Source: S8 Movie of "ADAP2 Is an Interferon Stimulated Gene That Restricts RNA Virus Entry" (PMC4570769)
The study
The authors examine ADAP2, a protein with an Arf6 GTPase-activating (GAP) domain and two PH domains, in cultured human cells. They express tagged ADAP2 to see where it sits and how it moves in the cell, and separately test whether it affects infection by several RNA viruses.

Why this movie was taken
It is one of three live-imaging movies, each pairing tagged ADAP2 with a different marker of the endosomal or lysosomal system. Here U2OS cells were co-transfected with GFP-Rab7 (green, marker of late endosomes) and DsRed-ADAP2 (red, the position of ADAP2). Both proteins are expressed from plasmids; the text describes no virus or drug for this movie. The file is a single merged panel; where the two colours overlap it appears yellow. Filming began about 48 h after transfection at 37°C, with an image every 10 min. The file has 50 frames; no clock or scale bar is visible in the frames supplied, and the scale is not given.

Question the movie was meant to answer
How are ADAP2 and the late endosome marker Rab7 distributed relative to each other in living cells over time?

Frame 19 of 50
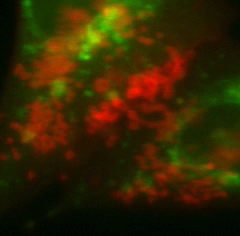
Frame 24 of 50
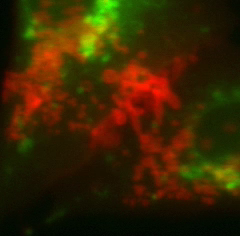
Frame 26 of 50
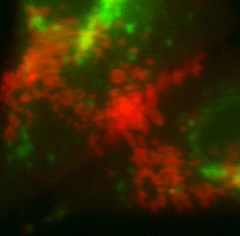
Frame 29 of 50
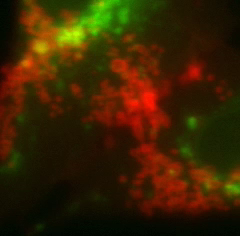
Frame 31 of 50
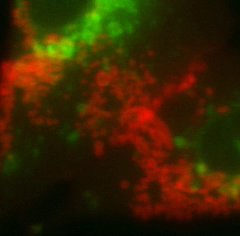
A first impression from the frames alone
A large rimmed ADAP2 body apparently stays Rab7-poor for at least 150 min, despite repeated Rab7 contacts. Frames: a round ADAP2 body of nearly constant size is recognisable from frame 19 to 34. A Rab7 spot touches it at frame 22. It touches and leaves the border mass (frames 24-30) without visibly merging, then lies against the Rab7 cluster by frame 34. Established: macropinosomes and early endosomes usually acquire Rab7 or recycle within tens of minutes. Inference: this may be a stalled or non-canonical compartment, held back by excess ADAP2 (Arf6 GAP activity or phosphoinositide masking) or lying outside the Rab7 route. Identity across 10 min gaps rests on size, roundness and isolation.

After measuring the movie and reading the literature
A long-lived ADAP2 compartment without visible Rab7
One round ADAP2-coated compartment, in one cell, keeps its size for about three hours without visibly gaining the late-endosome marker Rab7, in line with the source paper's own reports that ADAP2 vesicles last for hours and are excluded from Rab7 compartments.

What cannot be tested comes first. No marker in this cell shows the body's origin, age or LAMP1 status, and no ADAP2 mutant was imaged with Rab7. Its cause is therefore open, and the finding rests on 1 body in 1 cell.

What is seen is sound. A round compartment coated with ADAP2 can be followed from frame 19 to 38, about 190 minutes at the stated interval, with a steady radius of 7.35 +/- 0.36 px. Blind linking gives a 19-frame run; no other object exceeds 12, and shuffled frame order never exceeds 11. It is very probably one body.

It stays without visible Rab7. Green exceeds 15 units in 0 of 20 frames, while the strongest Rab7 objects average 104. A fainter rim could be missed. Green rises to 7.4 in the last five frames, beside the bright Rab7 cluster, where blur is the simpler reading. All 8 lasting ADAP2 discs in the movie stay below 15 units on average and at peak, yet 31 of 224 disc detections exceed it, so ADAP2 and Rab7 are not strictly exclusive. A Rab7 spot overlaps the edge in frame 22 and is gone in frame 23; one plane cannot prove contact.

The interpretation is partly supported. 'Outside the Rab7 route' is compatible; 'stalled' and 'held back by excess ADAP2' do not follow. In S3, 5 of 17 first-frame rings last all 23 images, about 3 h 40 min, against at most 2 under shuffling, so long life is not peculiar to this body, though some of those rings shrink. In S9, LAMP1 lies on 21 of 28 ring detections against 19% at control positions. In S7, EEA1 does so on 10 of 26 against 23%, a weak excess that sits awkwardly with a purely late compartment. Detections repeat across frames and are not independent.

The source paper holds nearly all of this. Fig 2D tracks single vesicles for 3 h 40 min. Fig 5 and the text report exclusion from Rab7 and association with LAMP1, with Fig 5F apparently taken from this movie. The Discussion proposes that ADAP2 keeps particles from Rab7 endosomes. What is left is the joining of two reported facts on one followed body. Elsewhere, persistent macropinosome vacuoles carry Rab7, and macrophage macropinosomes gain it in sequence.

I judge this a real, well-tracked example of behaviour the authors already reported.

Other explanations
1. Immature macropinosome stalled by excess ADAP2: about 12%. For: persistence without Rab7; some EEA1 rim signal on ADAP2 rings (10 of 26). Against: LAMP1 on most ring detections in S9. Cause untested.
2. Rab7 present below detection: about 10%, compatible with the main reading. For: small positive contrast, 7.4 in frames 34-38. Against: the late rise coincides with blur from the neighbouring cluster; no frame exceeds 12.
3. Several bodies in succession: under 5%. For: 10 min gaps, steps up to 15 px, frame 37 missed by the detector. Against: steady size, separation from competitors, shuffle test.
4. Rab7 on the membrane outside the focal plane: under 5%. The ADAP2 rim is in focus in the same image; no z-stack, so not excluded.
5. File artefact: under 2%. Consecutive frames always differ by about 6-10 units, and the body's median profile peaks at 176.

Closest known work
Nearest: PMC4570769 (source, opened). Same protein, cells and movie; reports hours-long tracks, Rab7 exclusion and LAMP1 association separately. Left as new: only the joining of persistence and Rab7 absence on one body.
PMC3118192 (opened): drug-induced macropinosome vacuoles accumulate without merging with lysosomes, and a macropinocytosis-like bypass to LAMP1 compartments is cited. Differs: those vacuoles are Rab7-positive within 30 min and LAMP1-positive.
PMC2726762 (opened): macropinosomes in RAW264 macrophages gain Rab5, Rab21, Rab7 then Lamp1; supports the reader's expectation, in another cell type.
PMC13500832 (opened): persistent macropinosome vacuoles, but with EEA1 and Rab7.
PMC12347555 (opened, ADAP2 in cardiomyocytes): keyword search found nothing on vesicles, macropinosomes, Rab7 or lysosomes.

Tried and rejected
Identity swap: rejected by blind linking and shuffling. Repeated frames and saturation: rejected. Red-to-green bleed: green and red do not rise together over time (r = -0.27). Late green rise as slow Rab7 gain: confounded by the neighbouring cluster. S3 duplicates reduced to 23 distinct images. My earlier visual impression that ADAP2 rings are EEA1-poor was not upheld cleanly: 10 of 26 against 23% control. A check returned nothing and was rerun as checks. My first version miscounted the LAMP1 rings (16 of 23 in a check, not 21); it is replaced by 21 of 28 with a control.

